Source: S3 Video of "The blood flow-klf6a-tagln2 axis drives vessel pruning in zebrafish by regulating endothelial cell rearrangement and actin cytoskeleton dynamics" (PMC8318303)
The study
The authors use live confocal imaging of transgenic zebrafish embryos to follow how the ventral capillaries of the caudal vein plexus, which contain vascular loops, are remodelled during development, and to test whether blood flow and certain genes play a part.

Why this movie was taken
It is one of five fast recordings (48, 51, 53.5, 56 and 58.5 hours post fertilization, hpf) made to measure red blood cell velocity in two neighbouring branches of a vascular loop. This one is at 53.5 hpf; no treatment is stated. The embryo is Tg(flk1:EGFP;gata1a:dsRed): green marks endothelial cells (vessel walls), red marks red blood cells. Live embryos were held in low-melt agarose without tricaine for the time-lapse. Single panel, 72 frames; the printed clock runs from 0 to 9.869 s, about 0.14 s per frame. Scale bar 100 µm. The frames do not label the vessels, the two branches or the flow direction, so which loop was measured is unsure.

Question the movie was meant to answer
How do red blood cells move through the two neighbouring branches at this stage, and how does their velocity compare?

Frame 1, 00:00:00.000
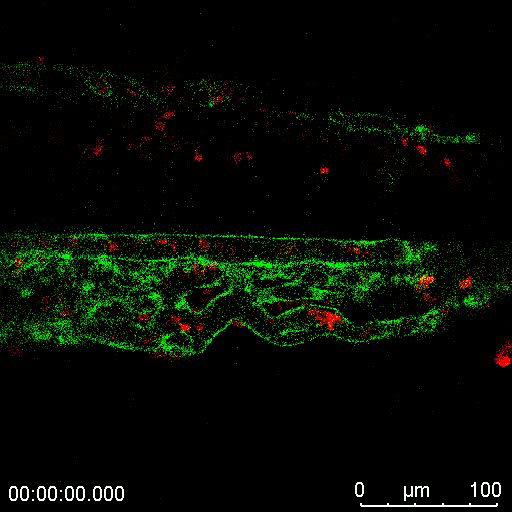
This is the tail circulation of a living embryo at 53.5 hpf. The flk1:EGFP endothelium outlines a long, straight tube, most likely the caudal artery, above the honeycomb of the caudal vein plexus. A fainter vessel near the dorsal side is probably the dorsal longitudinal vessel. The gata1a:dsRed spots between the two have no detected vessel wall around them, so they may be red cells in unseen intersegmental vessels or signal outside the circulation. In zebrafish generally, the heart drives blood down the artery toward the tail tip, and it returns headward through the plexus. There, endothelial walls surround islands of tissue, so blood divides around each island and rejoins. Each branch's share depends on its resistance and the pressure across it, and the resulting shear can influence which branches persist. The recording tests how red cells divide between two such branches, and how fast they travel.

At this stage the plexus is still highly branched, with open lumens and curved walls bordering several possible loops. One candidate lies in the ventral channel: beneath an arched dorsal wall, a faint endothelial partition separates an arch-side arm from a narrower arm along the ventral wall. Red cells lie in the artery and in several venous channels, so these paths are accessible to blood. A bright cluster in the ventral channel, beneath the arch, may be crowded or slow cells, while dimmer, broken signals may be faster ones. One frame cannot establish direction or velocity, and the measured loop is not labelled.

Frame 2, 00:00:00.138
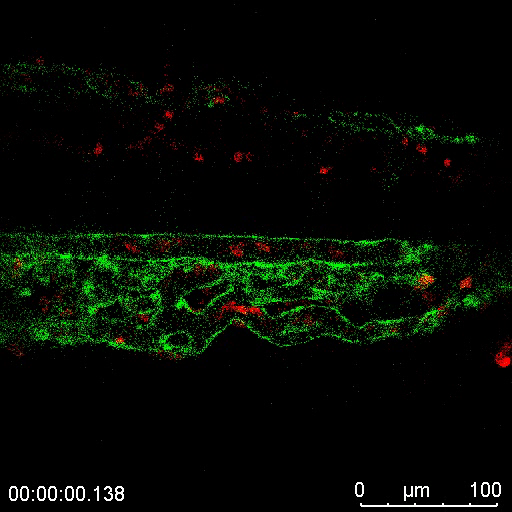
Venous blood is probably returning headward through the ventral plexus. The compact red-cell cluster has left its channel, and a stretched group now lies in the passage over the ventral notch, toward the body. If these are the same cells, they covered about 70 µm in 0.14 s, roughly 500 µm/s, so the bright cluster was crowded rather than slow, as I had allowed. A group farther headward has also gone, and a cell now lies beyond it along the ventral wall, which fits the same direction. The cluster may have lengthened because cells squeeze into file where the lumen narrows, though motion during the scan could also stretch it.

Arterial cells have rearranged too, but they cannot be matched one to one. The endothelial walls hold their shape, as expected because remodelling is far slower than flow. Several gata1a-channel spots between the artery and dorsal vessel stayed put, so they are stalled cells or non-circulating signal. One passage cannot compare the two branches.

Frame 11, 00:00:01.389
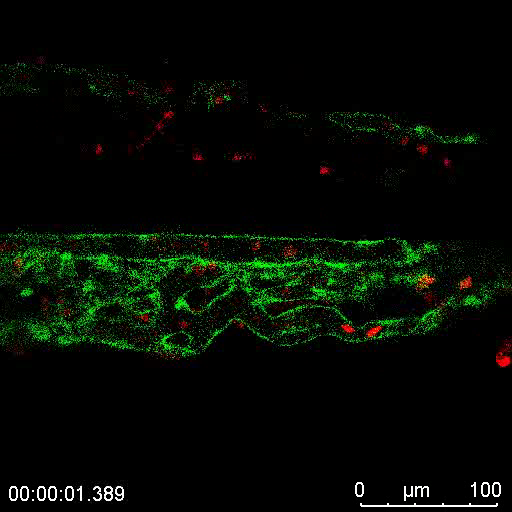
The ventral venous path carries red cells in bursts separated by mostly plasma. Soon after the previous note, a train of cells filled the channel from the tailward side of the arched wall, past the notch and toward the body. The traffic then thinned to a few cells. Now two elongated cells approach the loop in the channel just tailward of the arch, and few mobile cells remain beyond them.

The cells pass just beneath the arch, above the faint partition, and none is clearly seen in the arm along the ventral wall, so the two arms probably receive unequal numbers. In two separate steps a bright cell beneath the arch reappears at or beyond the notch about 70 µm away after 0.14 s (roughly 500 µm/s), headward and in line with the first step. Each depends on matching the right cell, because cells can move farther between samples than the gap to their neighbours. Arterial cell numbers also rose and fell, at least partly from uneven cell spacing.

A small gata1a:dsRed spot at the notch apex never moved. It lies just outside the endothelial wall, so it is not a cell stuck in the stream. Several others in the plexus also stayed put and are probably lodged or outside the lumens.

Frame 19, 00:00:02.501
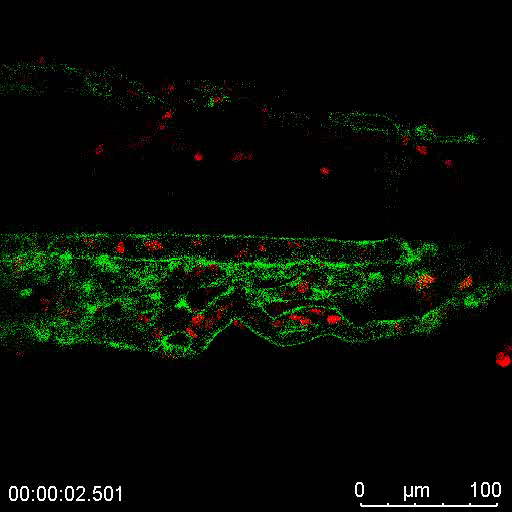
Red cells keep returning headward along the ventral path, now in repeated groups. Since the last note, a bright cell appeared headward of the arch, two more passed beneath it about 0.4 s later, and a train then crossed the notch. Now a fresh cluster fills the space under the arch, while others lie beyond the notch beside the small ring-walled island, around which blood may divide.

If the bright cell was one of the pair waiting tailward, it moved about 70 to 90 µm in 0.14 s (roughly 520 to 660 µm/s). Near 2.1 to 2.2 s, red cells under the tailward half of the arch reappear at the notch about 70 µm on (roughly 490 µm/s). In that same step two arterial groups keep their spacing while moving about 57 µm tailward (roughly 410 µm/s), the first good evidence for arterial direction. Both beds therefore move briskly together, as expected when one heartbeat drives both.

Occasional cells also appear in the channel dorsal to the arch, so that route is probably perfused, but sparsely. The ventral-wall arm carries no clear cells. Cell number is not velocity, so the branches remain uncompared. The artery also crowded and then thinned.

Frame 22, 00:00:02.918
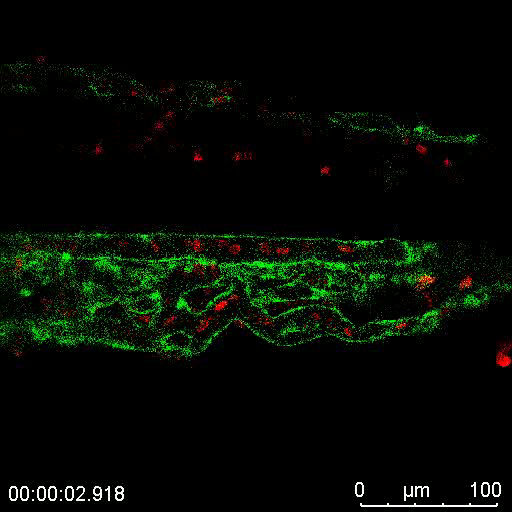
The dense group leaves the loop headward, then a thinner flow of red cells follows. The cluster beneath the arch moves as a block to and beyond the notch within 0.14 s: two of its bright cells keep their spacing over about 83 µm (roughly 600 µm/s), with later cells taking their place. By the next moment most have cleared, leaving scattered cells at the notch and new arrivals at the arch's tailward foot. A bright cell then appears just past the notch, but it could have come from the cell at the notch or from one still beneath the arch, so its speed is open.

Beyond the notch, cells appear mainly along the dorsal side of the ring-walled island. This weakens my suggestion that they divide there: the ventral side may be narrow or poorly perfused. The cell dorsal to the main arch disappears without a clear successor, so that route still looks sparse.

The artery thins and then refills as venous cell number falls. Uneven cell spacing can produce this, so cell number alone does not show the two beds pulsing at different times. A group just beneath the artery stays put, probably stalled. The two branches' velocities remain unresolved.

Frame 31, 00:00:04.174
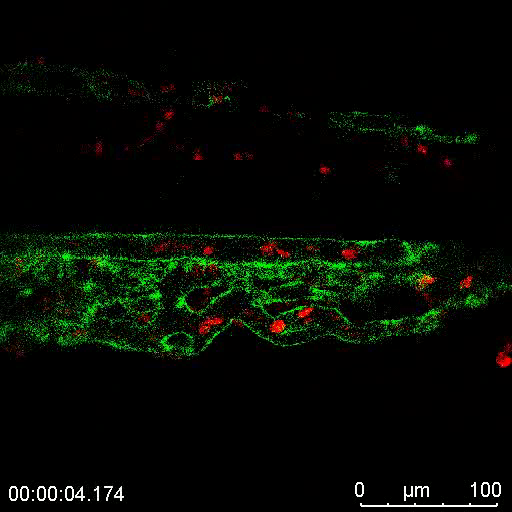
Another group of red cells reaches the loop after a mostly plasma gap, and cells still leave headward. Traffic is sparse at about 3.3 s and then builds. Near 3.8 to 3.9 s a large bright cell beneath the arch is followed, 0.14 s later, by a similar bright cell beside the ring-walled island. If they are the same, it crossed about 88 µm (roughly 630 µm/s). A slower match, from a cell at the notch 33 µm away, would require the large cell to vanish. The arch then nearly empties before a fresh group fills it.

The arterial wall pulses slightly but regularly, about 2.3 times a second (140 beats per minute), so each beat gets only about three samples. The groups of red cells come less often than that, so they probably reflect uneven cell spacing more than single heartbeats.

The new elongated cell lies just beneath the arch, while the round one is where the possible branches seem to rejoin, so it could have come from either. A cell also appears dorsal to the arch, shifts only a few micrometres in 0.14 s, and is later gone. If it is one cell, that plexus channel carries slower flow, probably from higher resistance or a smaller pressure drop. The measured branches remain unidentified.

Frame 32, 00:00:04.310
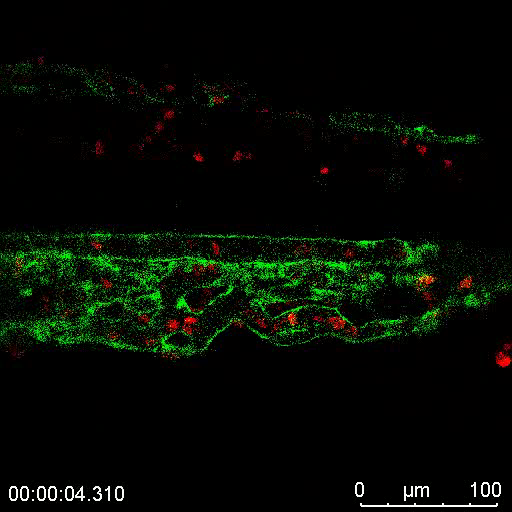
Headward return continues as the next red cells enter the loop. A new group appears at the arch's tailward foot and several cells are strung out beneath it, although little was visible just upstream a moment ago. They probably arrived quickly or came from a channel outside the focal plane.

Beyond the notch, the elongated signal is replaced by two separate cells dorsal to the ring-walled island. The two bright cells from the arch probably jumped there, one behind the other, covering about 85 to 95 µm in 0.14 s (roughly 600 to 680 µm/s), close to the large cell's step just before. Otherwise both would have had to vanish at once. A touching pair creeping forward at about 150 µm/s remains possible but explains less.

The strip between the faint dividing wall and the ventral wall again shows no clear cells, which fits unequal red-cell supply but gives no velocity there. The artery has thinned as the venous group arrives, but cell number is a poor guide to whether the two beds pulse together.

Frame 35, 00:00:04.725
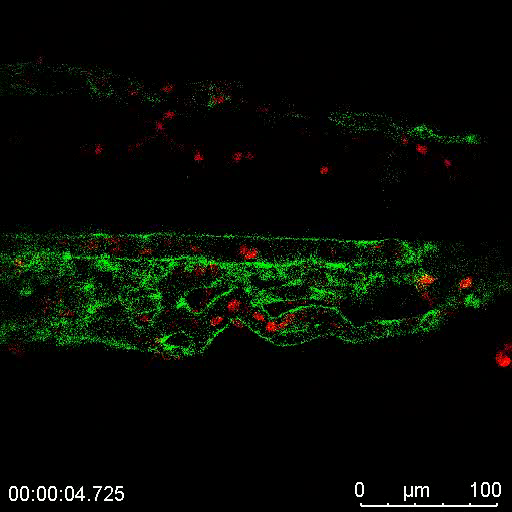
The loop passes another venous burst headward, and the cells that had just entered beneath the arch are now leaving over the notch. A cluster gathers at the arch's headward end and clears within 0.14 s, leaving two bright, well-spaced cells. By the end, several cells file toward and over the notch while the tailward half of the arch is nearly empty. The last step's speed is ambiguous: matching nearest cells gives about 20 to 30 µm (roughly 150 to 200 µm/s), whereas letting each cell pass its neighbour's position gives about 75 to 85 µm (roughly 530 to 610 µm/s), nearer the earlier block shifts. The trailing file still lies between the arch and the faint dividing wall, so the ventral-wall side again receives few cells and offers no velocity to compare.

In the artery, two cells seem to shift very little at first, then similar cells appear farther tailward. This could be a lull between beats, or new cells arriving where others had been, because arterial cells can also pass their neighbours' positions between samples.

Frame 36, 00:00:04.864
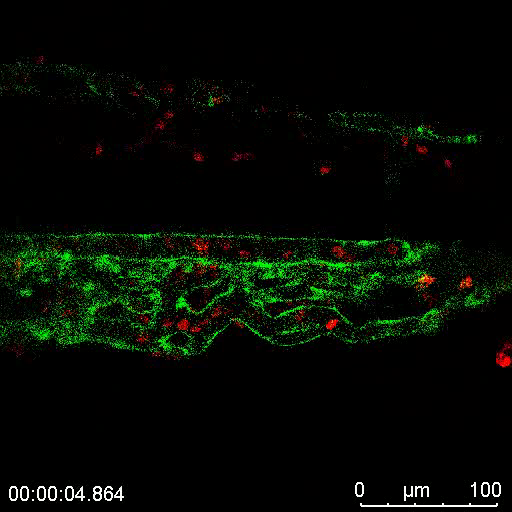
Artery and ventral vein both move briskly in the same 0.14 s step while the venous file finishes crossing the notch. The artery held little more than one two-cell cluster; it now carries several cells along its length, and a similarly shaped pair lies farther tailward. If it is the same pair, it moved about 65 µm (roughly 475 µm/s), strengthening the case for tailward arterial flow.

In the venous path, cells spread from the arch to just beyond the notch are replaced by a row from the notch to the dorsal side of the ring-walled island. The round bright cell at the arch's headward end is best matched by the brightest cell beside that island, about 77 µm on (roughly 550 µm/s). Keeping all four in order would give only 260 to 330 µm/s, but the file as a whole matches the larger shift better. Similar speeds in both beds suggest that the beat reaches them nearly together.

Behind them the arch has nearly emptied. A bright cell now sits at its tailward foot, where the possible branches seem to part; the branch it enters next would be informative. The ventral-wall side still gives no velocity.

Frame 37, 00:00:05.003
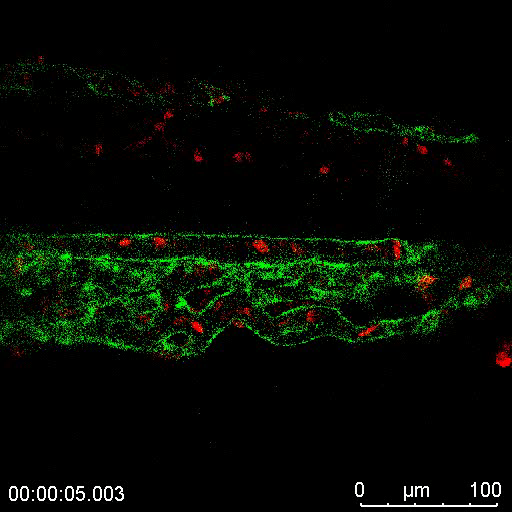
The cell waiting where the branches part has probably shot through the loop rather than lingered. The foot of the arch is now empty, and a cell of nearly the same brightness lies beside the ring-walled island, about 109 µm farther headward after 0.14 s (roughly 780 µm/s). The dim cell ahead of it, beneath the arch, has a possible match just beyond that, with a similar shift. A dim cell now beneath the arch, above the faint dividing wall, is then probably a later arrival. The alternative, that it is the waiting cell creeping 17 µm, would require that cell to fade sharply. The branch taken by the waiting cell was therefore not seen, although no cell shows on the ventral-wall side. Another elongated cell is approaching from tailward.

In the artery, several cells reappear about 38 to 44 µm farther tailward if nearest cells are matched (roughly 280 to 320 µm/s). A larger jump is just as possible with cells this close together. Comparing this step with the last, flow probably quickens within a single beat.

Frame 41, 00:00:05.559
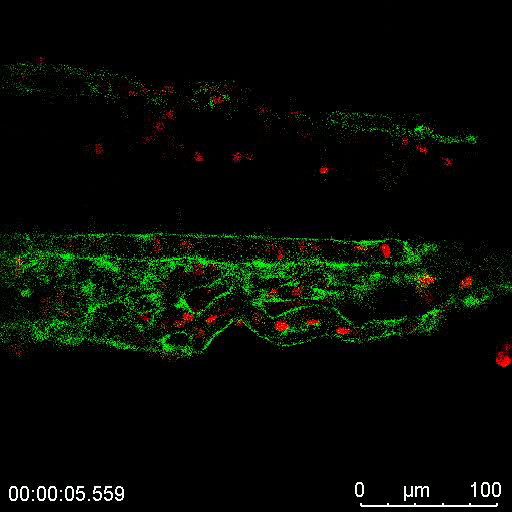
Arriving red cells keep entering the arch-side path. The elongated cell at the foot, where the branches part, is gone 0.14 s later, and both bright cells then present lie beneath the arch, above the faint dividing wall, so one of them may be it. In the next step those two cells reappear beyond the notch about 71 and 80 µm on (roughly 510 to 575 µm/s) with similar spacing. After a thinner spell, three bright cells now span the arch from foot to headward end, a new venous burst. The ventral-wall side still gives no velocity.

A red-cell clump also appears in the plexus channel dorsal to the arch and, by the next time point, is probably a pair slightly farther headward. A shift of 8 to 17 µm (60 to 125 µm/s) supports slower flow there, though cells entering the focal plane could mimic it.

Arterial direction is now firmer: in that same step at about 5.2 s two arterial cells move about 67 µm tailward with their spacing kept (roughly 485 µm/s). Artery and vein again move fast together.

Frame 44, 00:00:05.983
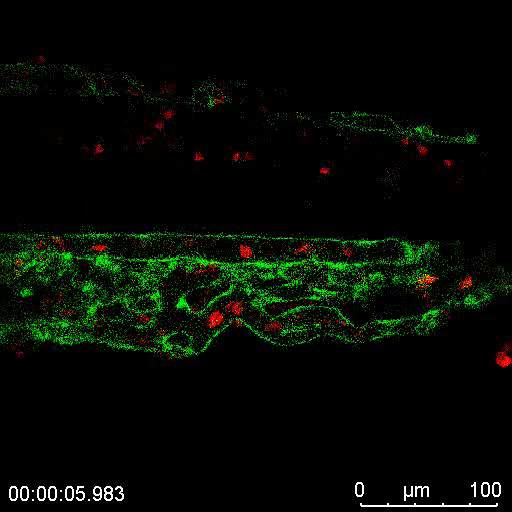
The venous burst clears the loop headward. Early on, the bright cell at the arch's headward end probably reappears beside the ring-walled island about 67 µm away after 0.14 s (roughly 480 µm/s), and its followers shift similarly. The later cells are less certain. A bright cell beneath the tailward half of the arch has near neighbours in successive time points about 18 and 23 µm apart, but such short links could join different cells, so they do not show that the burst slowed. The leading cells gather into a clump over the notch, then two bright cells remain there, and the arch behind holds only dim ones. Dim cells near the faint dividing wall cannot be assigned to a branch, so the comparison is still open.

The pair in the plexus channel dorsal to the arch vanished within 0.14 s. This weakens my reading of slow flow there, because the cells may instead have passed through the focal plane.

The artery first dimmed and thinned, then gained several bright cells, probably fresh arrivals, as the venous burst faded.

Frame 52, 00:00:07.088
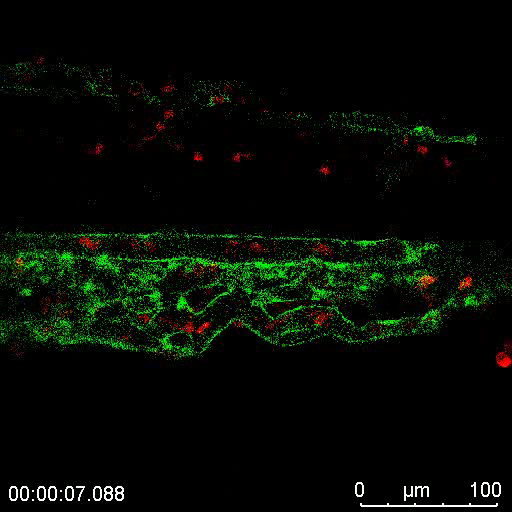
The loop clears its burst, runs sparse, then passes a denser venous group. The bright clump over the notch is replaced by dimmer cells around and headward of the ring-walled island. Three cells beneath the arch then reappear beside and beyond that island in similar spacing. If correctly matched, each advanced about 80 to 85 µm in 0.14 s (roughly 580 to 610 µm/s).

A crowded train follows at 6.67 s and thins within about 0.4 s. Its last bright pair leaves the notch, but nearest-cell and longer matches give different speeds. One cell lies where the branches seem to rejoin; it could have come from the ventral side, so the comparison remains open.

Near 6.0 to 6.1 s three arterial cells move about 67 µm tailward with their spacing kept (roughly 480 µm/s). Artery and vein give their clearest block shifts about once every three samples, at the same points of the beat. The beat therefore probably reaches both with little delay, although three samples per beat would hide an offset of a few hundredths of a second.

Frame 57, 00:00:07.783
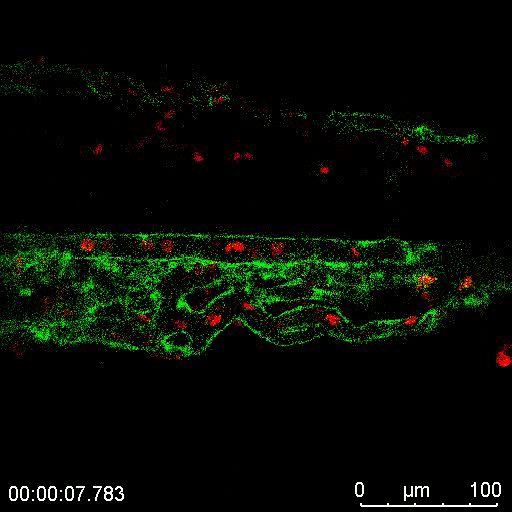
Red cells keep crossing the loop quickly, and flow speed probably rises and falls within each beat. First, a cell beneath the arch is replaced by a bright one beside the ring-walled island about 103 µm on in 0.14 s (roughly 740 µm/s). A spaced pair under the arch then reappears beside the island about 75 µm away (roughly 540 µm/s), with its spacing kept. Short links of 8 to 17 µm are also possible in the first step, but they would leave the vein almost still between fast steps. The arch empties briefly before a compact group enters and more cells follow from tailward. That group reappears past the notch about 87 µm on (roughly 630 µm/s).

The artery also thins and then refills, almost together with the venous path, although cell number is a poor marker of pulse phase. In the step when the compact venous group crosses, arterial cells shift at a similar speed.

A cell just headward of the arch could have come from beneath it or from its dorsal side. With no clear cells on the ventral-wall side, the branch comparison remains open.

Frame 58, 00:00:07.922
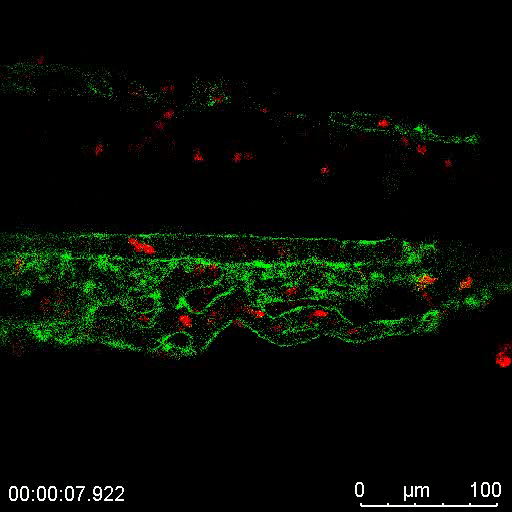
Red cells in the new venous group keep moving quickly toward the body. A bright cell now sits just headward of the arch, where the possible branches rejoin. No bright cell lay close behind that spot beneath the arch, so it most likely came from the arch's tailward foot. Matching its neighbours in the same order gives shifts of about 47, 55 and 66 µm in 0.14 s (roughly 340 to 480 µm/s). A slower pairing (70 to 150 µm/s) would need this cell to come from dorsal to the arch or from out of focus.

A cell now appears in the plexus channel dorsal to the arch, so that route still carries occasional cells. A dim one near the headward end of the faint dividing wall cannot be assigned to a branch, leaving the comparison open.

The artery thins while a compact clump appears toward its body end; its source is unsure, because the nearest earlier cell (about 40 µm behind) need not be the right one. A bright red cell also appears inside the probable dorsal longitudinal vessel, so it is perfused.

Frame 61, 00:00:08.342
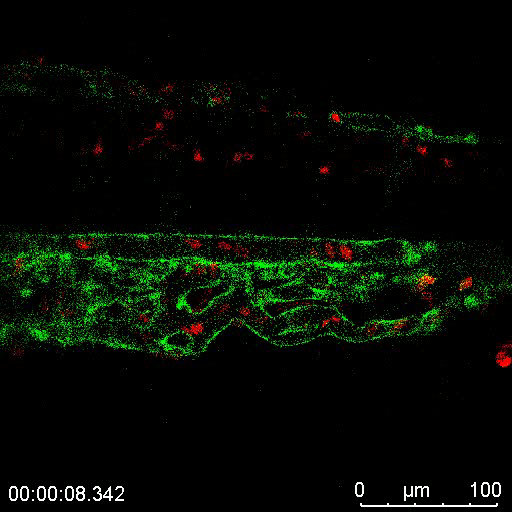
Blood keeps draining headward as more red cells enter. The arch and notch cells first reappear about 55 µm farther on (roughly 360 to 390 µm/s) if their order held. In the next step a pair at the arch's tailward foot most likely jumps ahead with its spacing nearly intact, about 81 to 84 µm to the notch (roughly 590 to 600 µm/s). The slower reading, one cell advancing at about 210 to 255 µm/s, leaves the brightest foot cell without a clear successor. A new pair now sits at the foot with others behind, and none clearly takes the ventral-wall side.

In the artery, two cells seem to shift little at about 8.1 to 8.2 s, but the arterial pattern as a whole fits a tailward shift near 530 µm/s in that step better. The still pair is then probably different cells in similar places, and artery and vein again move together. The cell in the plexus channel dorsal to the arch vanished in one step.

One red cell can be followed along the dorsal longitudinal vessel through four time points. It travels headward, slows from roughly 150 µm/s to under 30 µm/s, and comes nearly to rest at the headward end of the visible segment, which suggests sparse, uneven perfusion there.

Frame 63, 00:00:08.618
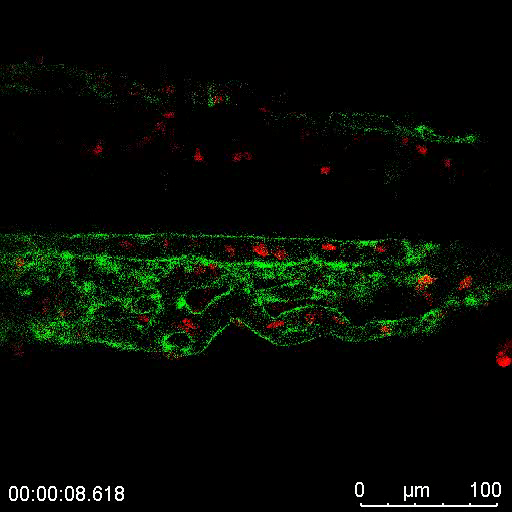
Artery and ventral vein are probably both moving briskly in the latest step. In the artery, cells with similar brightness and spacing reappear about 85 µm farther tailward after 0.14 s (roughly 610 µm/s), and the venous pattern shifts headward by a similar amount. A smaller arterial shift of 40 to 50 µm is possible but fits the whole row less well. Over the full 0.28 s, three inflow positions at the arch's tailward foot reappear beneath the arch only 40 to 45 µm on. At the speeds of the single steps those are probably later cells that have taken similar places. Red cells beside the ring-walled island occupy nearly the same place throughout, more likely by steady exchange of cells than by standing still.

These steps therefore give no sign that the vein slows while the artery surges. Nearly simultaneous pulses would be expected when the artery connects to the plexus over so short a distance.

The dorsal longitudinal vessel's cell left within one step after nearly stopping, so it was in transit. The ventral-wall branch still shows no clear cell to compare.

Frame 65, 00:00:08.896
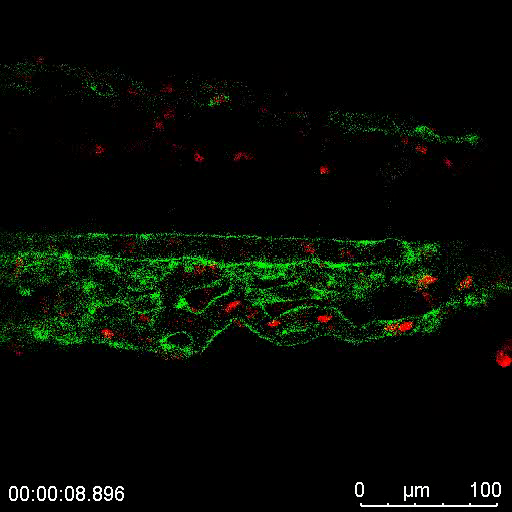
Red cells keep passing beneath the arch while fresh ones press in behind, but the speed of the file cannot be settled here. A compact bright cell beneath the headward part of the arch has close successors up to the notch about 18 then 16 µm apart per 0.14 s, with a diffuse follower keeping its place behind it. Read as one cell, that would be only 115 to 130 µm/s. Cells here sit closer together than the distance covered in the clearer steps, so the row may instead have moved on by one or more places, implying at least 260 to 345 µm/s. Two bright positions do lack clear successors in the faster reading, so neither is excluded.

Two more bright cells now reach the inflow tailward of the arch, probably the next venous burst. The artery thins: a crowded row gives way to a bright clump, then a few dim cells, which reflects uneven spacing as much as pulse phase. The ventral-wall side still offers no cell that can be tracked, so the branches remain uncompared.

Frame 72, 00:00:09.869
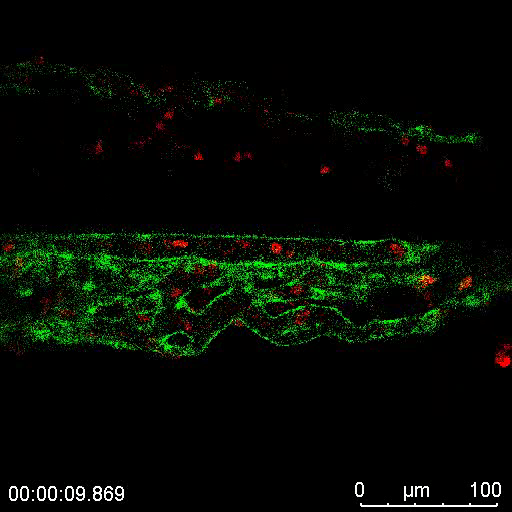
The loop clears the crowded file quickly, thins, then passes more cells headward. The bright pair waiting in the inflow reappears beneath the arch's headward half about 89 µm on after 0.14 s (roughly 640 µm/s), and the arch nearly empties by 9.17 s. After 9.45 s new cells enter. A pair near the arch's tailward foot is then matched either at the notch, about 65 to 71 µm on (roughly 470 to 510 µm/s), or beside the ring-walled island, about 113 to 115 µm on (roughly 820 µm/s), where spacing and brightness agree better. By the end one diffuse group remains beneath the arch.

In that step a nearby bright arterial cell could have moved only about 22 µm tailward, but this nearest-cell match is no firmer than a longer one and does not show the artery slowing.

New cells dorsal to the arch and notch confirm occasional entry into those channels. Over the recording, the arch-side path carries pulsatile flow whose clear block shifts are about 500 to 600 µm/s, with faster steps probably near 800 µm/s. The ventral-wall arm has an open lumen but never gave a trackable cell, so it was nearly free of red cells throughout and its velocity cannot be measured from them.

